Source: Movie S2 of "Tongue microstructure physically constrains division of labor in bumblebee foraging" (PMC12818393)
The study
The authors measure the tongues of Bombus terrestris queens and workers by scanning electron microscopy and film living bees drinking artificial nectar of different sugar contents, to ask how tongue structure relates to nectar uptake. They describe the proboscis as a pair of galeae and labial palpi that form a feeding tube around a tongue (glossa) carrying slender hairs on ring-like segments.

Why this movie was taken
It is the high-speed close view of feeding. One queen drinks 50% (wt./wt.) sucrose solution from a glass capillary. It is a single panel of transmitted-light-style imaging, with no fluorescent markers; colours are not reporters. The movie opens with a text title card. The card says it was recorded at 1000 fps and displayed at 30 fps, so playback is about 33 times slower than real time. No clock or scale bar is visible in the frames seen, and parts are not labelled there. Some file frames are repeats.

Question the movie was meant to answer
How do the tongue and the liquid surface around it behave while a queen feeds?

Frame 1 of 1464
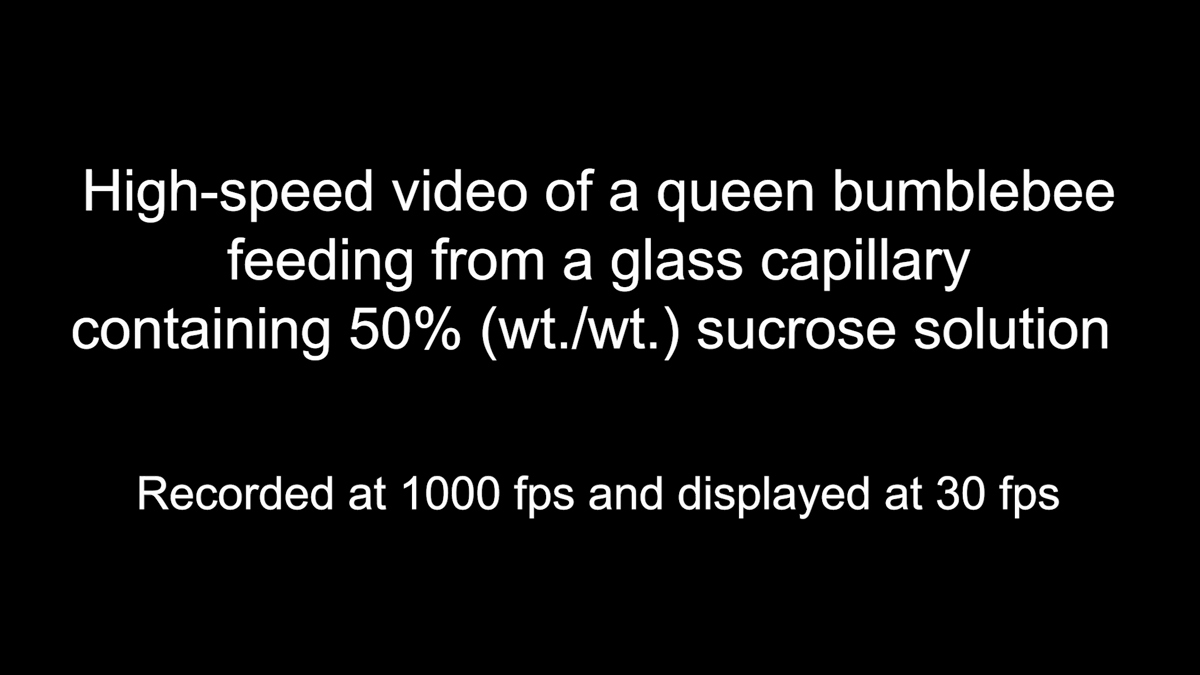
A bumblebee queen drinks by lapping: she works a hairy tongue, the glossa, in and out of a feeding tube formed by the paired galeae and labial palpi. From other work on bumblebees, muscles at the base of the proboscis drive the glossa forward and back several times a second. Its slender hairs, set on ring-like segments, spread in the liquid and hold nectar between them by viscosity and surface tension. On retraction the load is drawn into the tube, where it is unloaded and sucked toward the mouth by the muscular pump in the head.

Here the meal is 50% sucrose, roughly fifteen times as viscous as water at room temperature. That gives a high energy return per load but resists flow through narrow spaces, so what the hairs hold, and how far liquid clings or climbs around the tongue, could limit intake. The capillary should let us follow the tongue and the liquid surface together through each lap.

None of this is visible yet: the frame is only the title card, so the queen's feeding state is unknown. Its stated 1000 fps samples each millisecond, enough to divide one lap into many steps.

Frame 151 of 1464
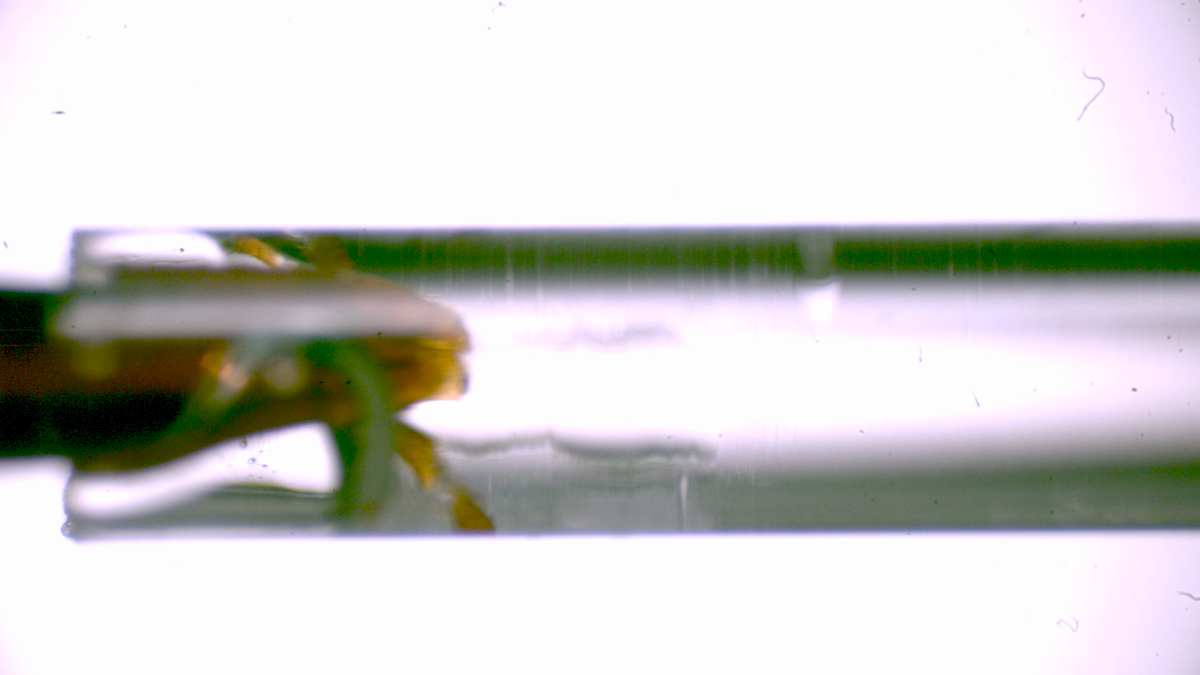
The queen has her proboscis inside the capillary and is probably at or near the retracted part of a lap. The dark, tapering sheath of galeae and labial palpi enters the open end, but no hairy glossa is clearly visible beyond its amber tip. In this position, a loaded glossa would be unloading inside the tube. One frame cannot show direction, and a thin or blurred tongue tip could be missed.

The slender jointed pieces splayed toward the glass walls are probably the end segments of the labial palpi, which in other bees carry touch and taste sensilla. Just behind them, a curved boundary closes the clear space beside the mouthparts. I read this as the meniscus, with air toward the head and sucrose solution ahead. If so, the feeding tube's tip is already immersed, and the glossa would extend directly into liquid rather than cross an air gap. Refraction by the glass makes that boundary provisional until it moves.

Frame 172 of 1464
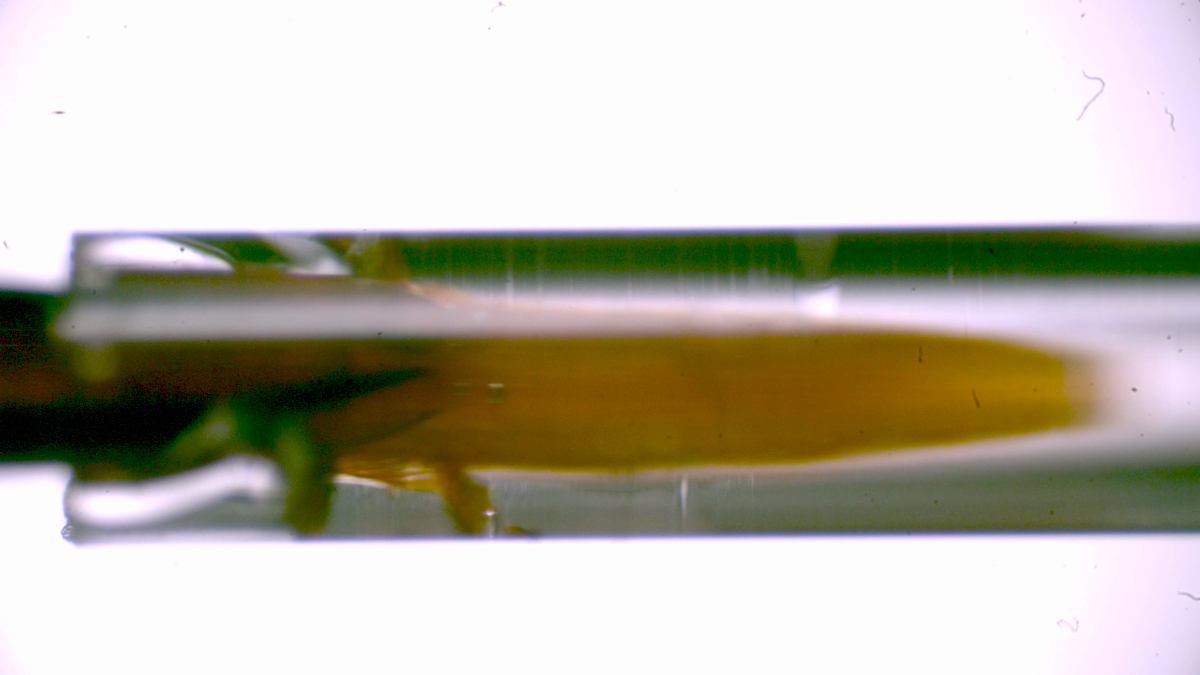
The queen starts a lap by driving her glossa out of the feeding tube. The tip barely emerges at first, then shoots about two capillary diameters deeper within roughly a dozen milliseconds, fewer if some frames are repeats. The earlier pose was therefore the retracted end of a lap. The sheath stays almost still, so the tongue slides out between the galeae and palpi rather than the whole proboscis pushing forward. Proboscis muscles, perhaps helped by elastic recoil of the tongue's rod, probably power this.

The shaft keeps a smooth, tapering outline, suggesting that its hairs lie mostly flat, which would lower drag in thick syrup. The soft edge at the tip may only be motion blur.

Meanwhile the curved boundary beside the mouthparts shifts toward the open end, shrinking the clear space. This supports reading it as a meniscus: the advancing tongue probably displaces liquid backward, although palp movement may contribute.

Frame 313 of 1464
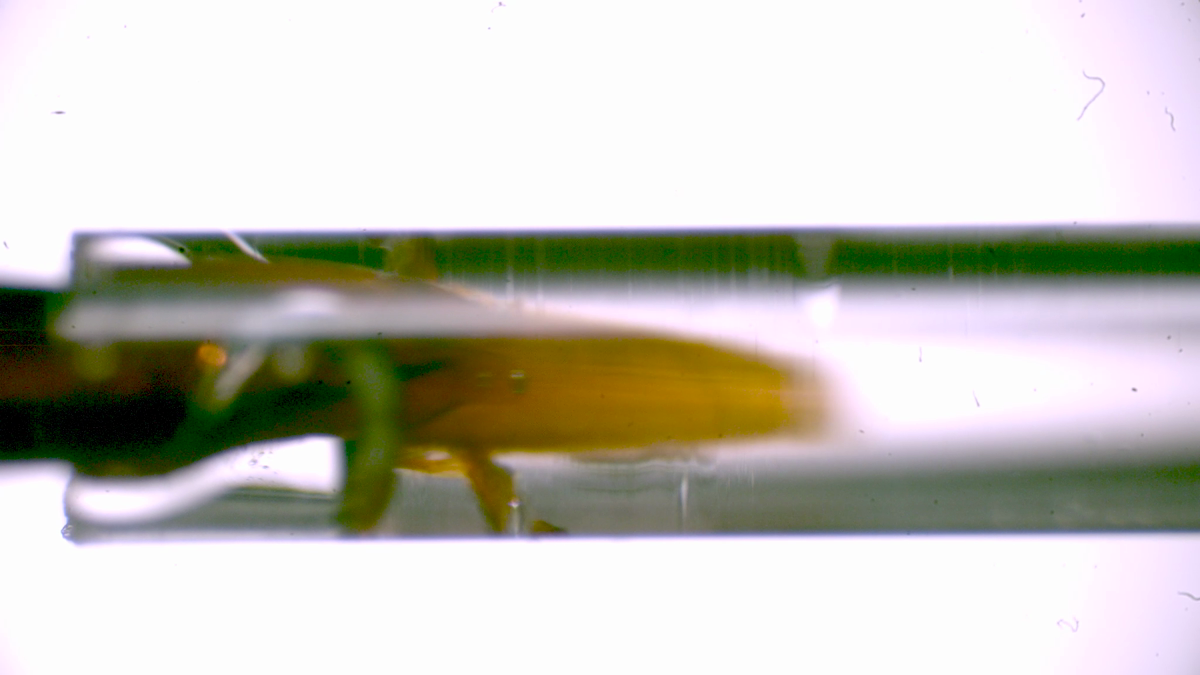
The queen completes most of one lap and begins the next, and her tongue turns back while its hairs are still rising. The glossa goes out smooth, then bristles as it nears full reach: its hairs stand out in a herringbone that nearly approaches the glass, enlarging the volume of syrup it can hold. The tip is out of view by then, but the texture of the visible shaft slides headward from about frame 190, so slow retraction and brush loading overlap. The base starts back before the outer part, so the visible tongue lengthens by about a tenth, although rotating hairs could add to this. In honeybees, too, hair erection accompanies segment stretching (PMC8465255).

The shaft slides back almost one capillary diameter before the terminal lobe, probably the flabellum, is fully in view. That puts maximum reach near 3.3 diameters beyond the tube. The last part is faster, with hairs trailing more nearly lengthwise; the tongue slips into the tube, where unloading probably occurs, and re-emerges smooth. Discounting repeated frames, the lap takes about 115 ms, or almost nine per second.

The meniscus moves deeper as the tongue withdraws, then back as it re-emerges, consistent with uptake and displacement, though the palps shift too.

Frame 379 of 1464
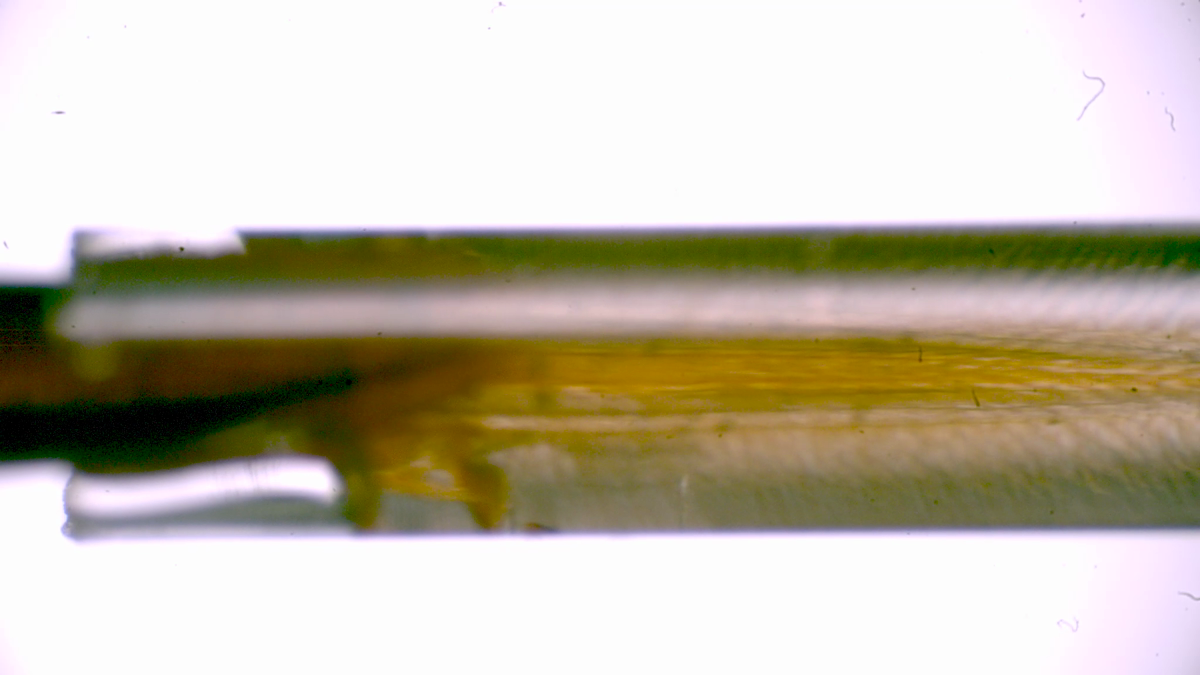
The queen drives her glossa out again, then spreads its hairs in the syrup while already drawing it slowly back, so the overlap of loading and retraction is a repeated part of her stroke. Within about 11 ms at most the tongue passes out of view, soon showing a herringbone of hairs. Over roughly the next 20 ms the hairs fan out almost to both glass walls, and the dense core looks narrower and paler as they separate.

There is no true pause in this spread state. From about frame 334 the texture of the shaft slides headward without stopping, by about 0.6 capillary diameter by the end, far more slowly than it went out. A slow pull probably gives viscous syrup time to fill and stay in the gaps between hairs. The part near the tube starts back first, so the visible shaft lengthens by nearly a tenth as the hairs fan out, which fits the honeybee link between hair erection and segment stretching.

The meniscus moves toward the open end during extension, as displacement predicts, then creeps inward while the hairs remain spread. Withdrawal of the shaft explains that creep directly; suction or filling of the brush could add to it. The glossal tip is still out of view, and the palp tips shift headward late.

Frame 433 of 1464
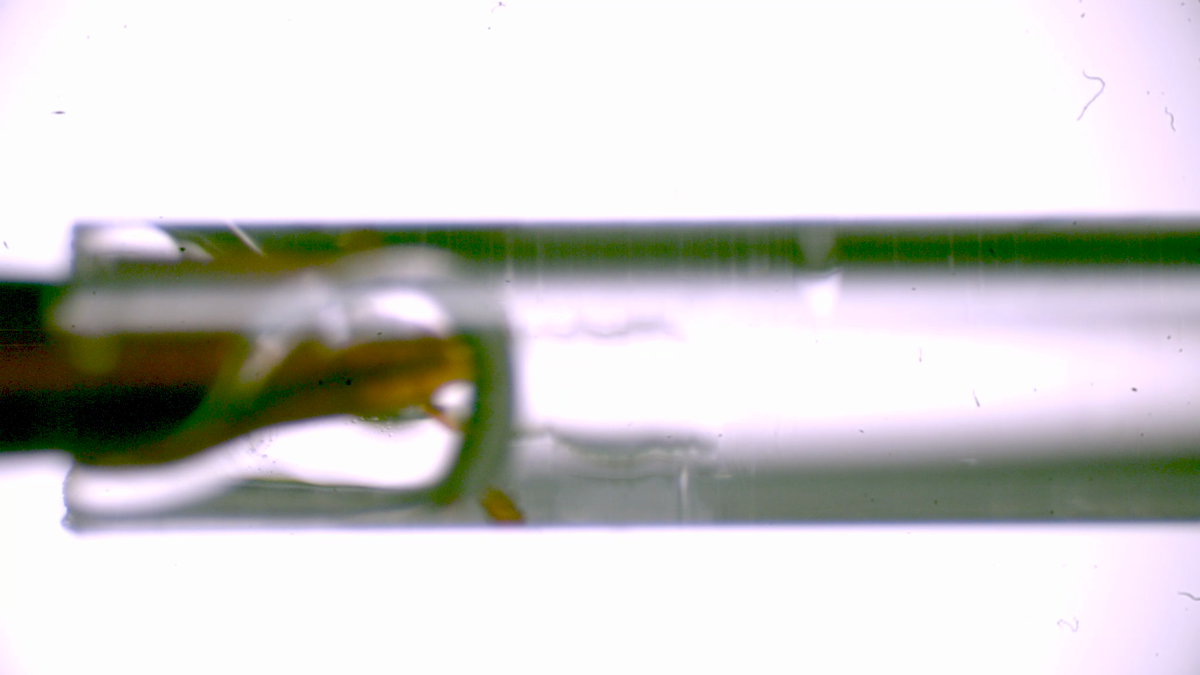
The queen pulls her loaded glossa back into the feeding tube, finishing in a fast stroke the retraction that began slowly. The tip re-enters view with its terminal lobe last in line and clear syrup behind it, and the hairs trail lengthwise around the core. It speeds up toward the tube, disappearing within about 36 ms at most. Swept-back hairs probably keep syrup trapped between them while adding little drag; unloading inside the tube is hidden.

As the tongue leaves, the meniscus sweeps deeper by about half a capillary diameter or more and resolves into a full curved front, confirming air on the head side. Removal of tongue volume and its syrup load explains this; only a lap-to-lap difference would measure intake. The tube tip now lies at that front, so my earlier reading of it as immersed doesn't hold for this moment.

Over the last 9 ms the front slips slightly headward, perhaps from capillary relaxation or the next protraction starting inside the tube. The wavy lines beside the tongue's path keep the same shape and place as before the first filmed lap, so they probably mark something on the glass rather than a wake.

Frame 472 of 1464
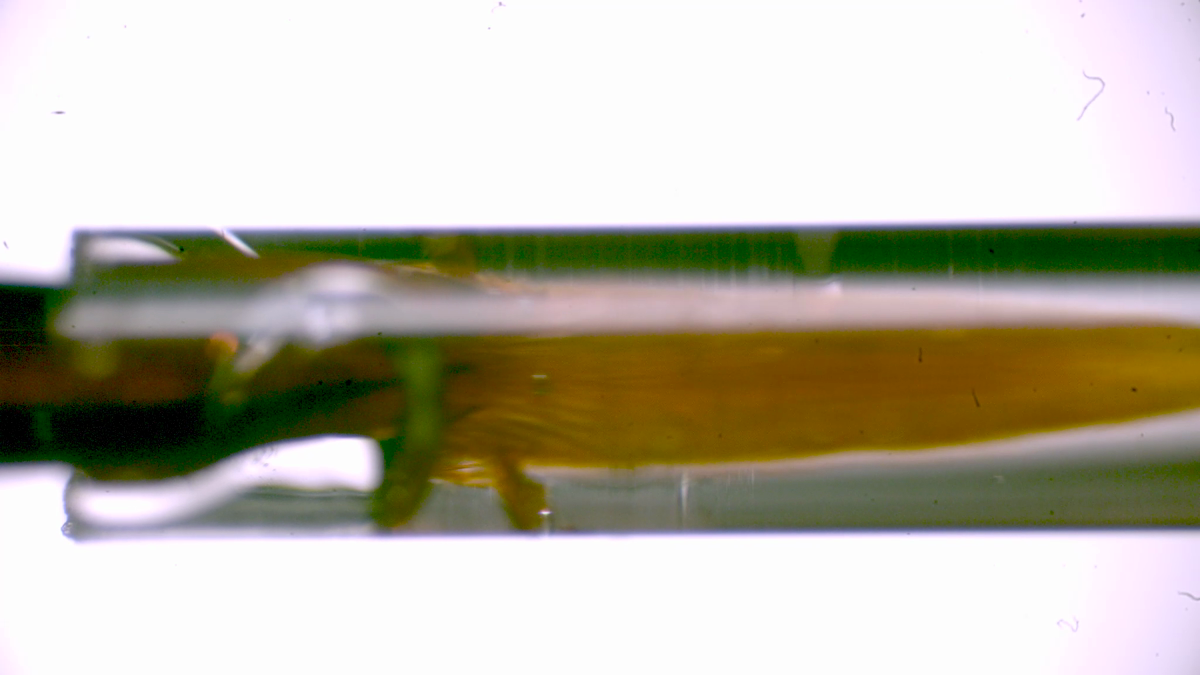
The queen holds her glossa inside the feeding tube, then fires it out for another lap. For at least 13 ms, fewer if frames repeat, almost nothing moves outside the tube. This pause is probably when syrup is squeezed or sucked from the hairs, although that step is hidden. The tip then emerges through the meniscus at the tube opening and accelerates, covering about one capillary diameter in 6 ms before leaving view.

The shaft again goes out smooth, with its hairs mostly flat. By the end, fine oblique striations near the tube may mark hairs beginning to lift at the base, ahead of full bristling.

The meniscus stays nearly still during the pause and moves headward once the tongue emerges. That timing strengthens displacement as the cause of its outward shift. The wavy lines hold their place throughout the pause, as expected of a mark or residue on the glass.

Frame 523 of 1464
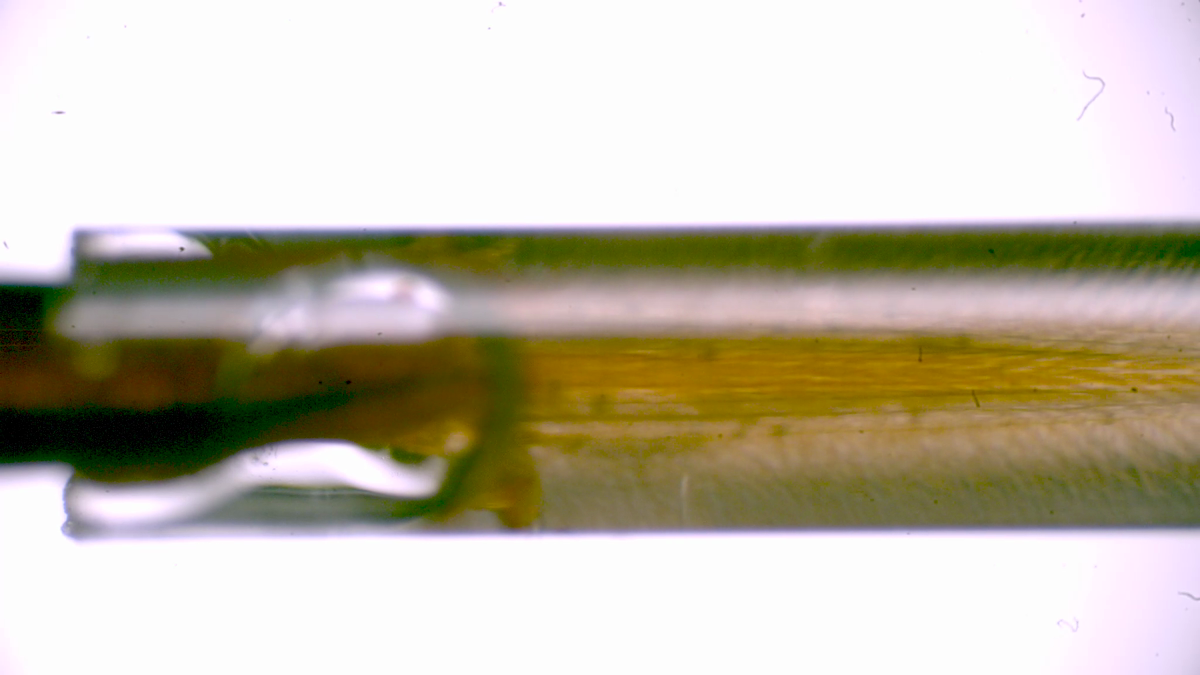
The queen spreads her glossal hairs into a loading brush and starts drawing the tongue back before they are fully open. The oblique striations seen last time were the start of this: within about 9 ms at most, the whole visible shaft shows a herringbone. Over roughly the next 15 ms, hairs farther from the tube almost reach the glass, while those beside it fan out later. The core then looks narrower and paler, with fine lengthwise lines, as hairs that hid it swing outward.

The shaft's texture reverses at about frame 487 and slides headward by roughly half a capillary diameter by the end, although the glossal tip is still out of view. The part near the tube leads, so the visible tongue again lengthens by nearly a tenth during erection.

The meniscus barely moves until the shaft reverses, as expected if hairs rearrange within syrup rather than change its volume. It then creeps deeper from about frame 490, in step with the shaft but more slowly, and the air pocket's front stretches along the glass. Early retraction therefore accounts for the creep; suction through the feeding tube could still add to it, but nothing here requires it.

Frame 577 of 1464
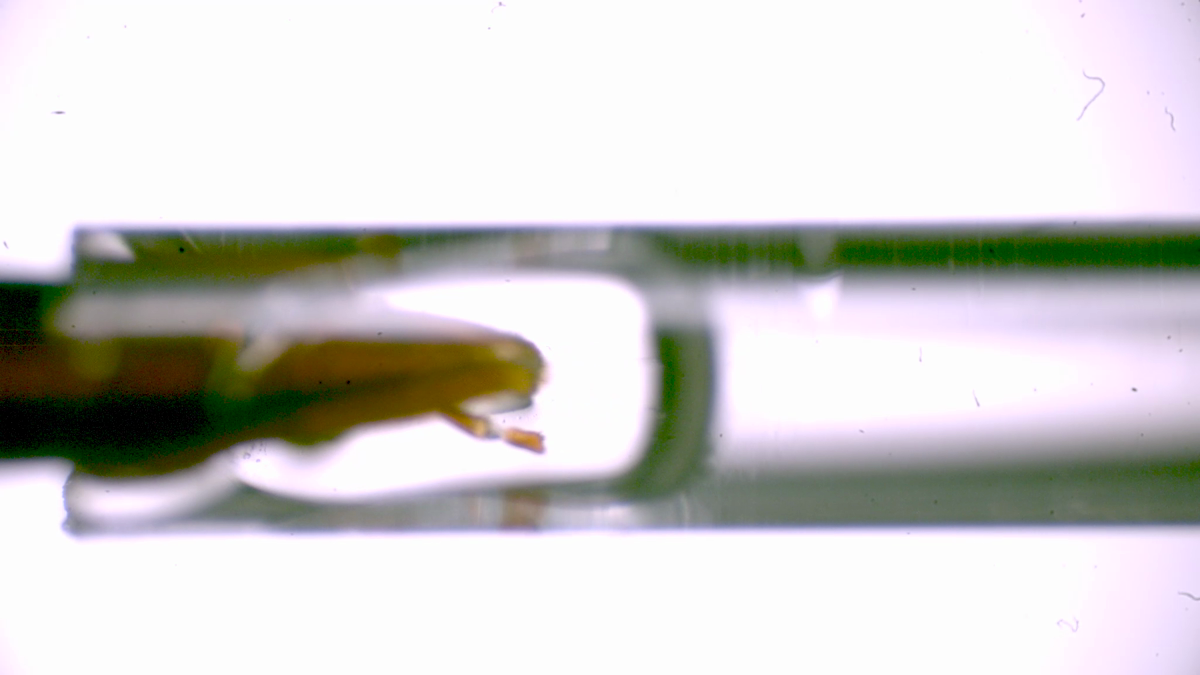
The queen hauls her loaded glossa back through an air gap, so the tongue itself, rather than suction through an immersed tube, must bring in the last part of this load. As the hairs fold lengthwise, the terminal lobe re-enters view, covers about a third of a capillary diameter in 9 ms, then more than twice that in the next 9 ms, and is hidden within another 9 ms at most.

The meniscus passes the tube opening while the glossa still bridges it, and keeps moving deeper. This favours retraction over direct suction for that later movement. In the gap the tongue is a narrow core with a pale, smooth-edged coat, probably hairs drawn together by surface tension around trapped syrup.

Once it is gone, the tube tip sits nearly half a diameter short of the front, whereas it touched the front at the last full retraction. Net intake probably explains the difference, though slight withdrawal of the mouthparts may contribute. The next lap would have to start through air.

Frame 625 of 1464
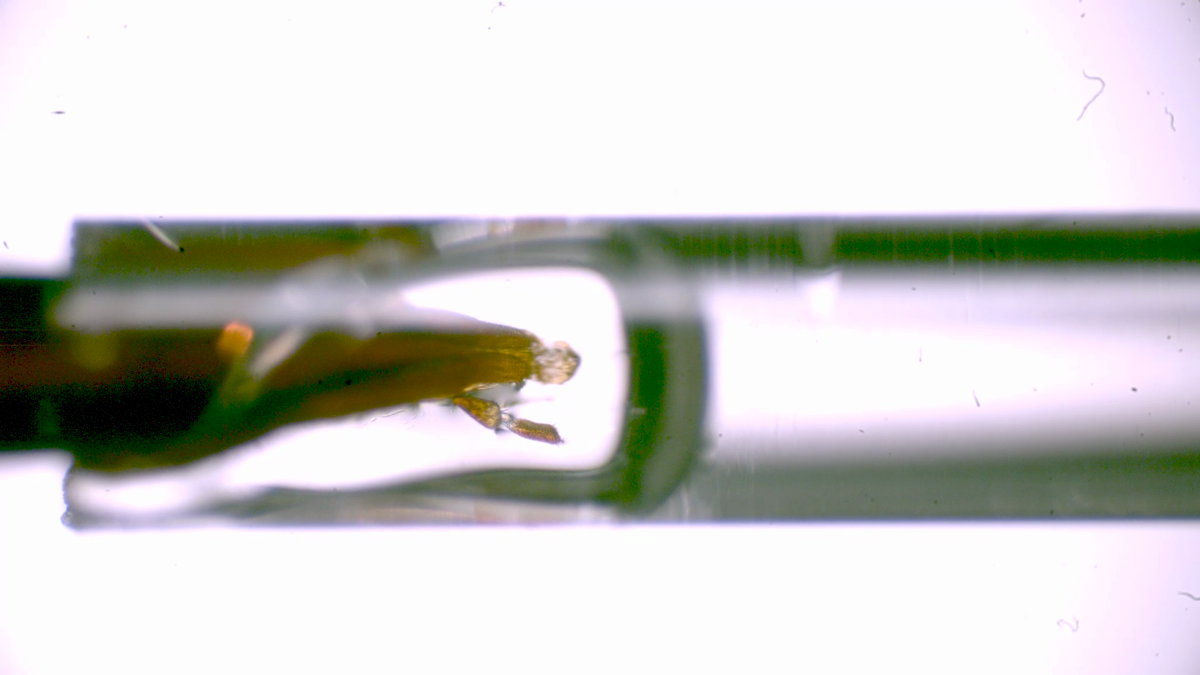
The queen keeps her glossa inside the feeding tube for up to about 40 ms, then begins the next lap across air, as the gap left by her last load required. The longer wait, compared with at least 13 ms before, would allow more time for unloading, although that stays hidden. The glossa then pokes out as a pale, knobbly lobe, probably the flabellum with its hairs clumped by leftover syrup. It stops being hidden only in the last 8 ms or so and has not yet reached the liquid.

The meniscus slips headward early, mostly within the first 8 ms, then holds nearly still, even as the lobe appears. With air separating tongue from syrup, protraction cannot have pushed it. Capillary relaxation after retraction, perhaps with syrup refilling the tongue's vacated path, fits better, also for the similar slip two laps ago. It also means part of the final air gap at retraction was transient, so net intake explains less of it than I suggested.

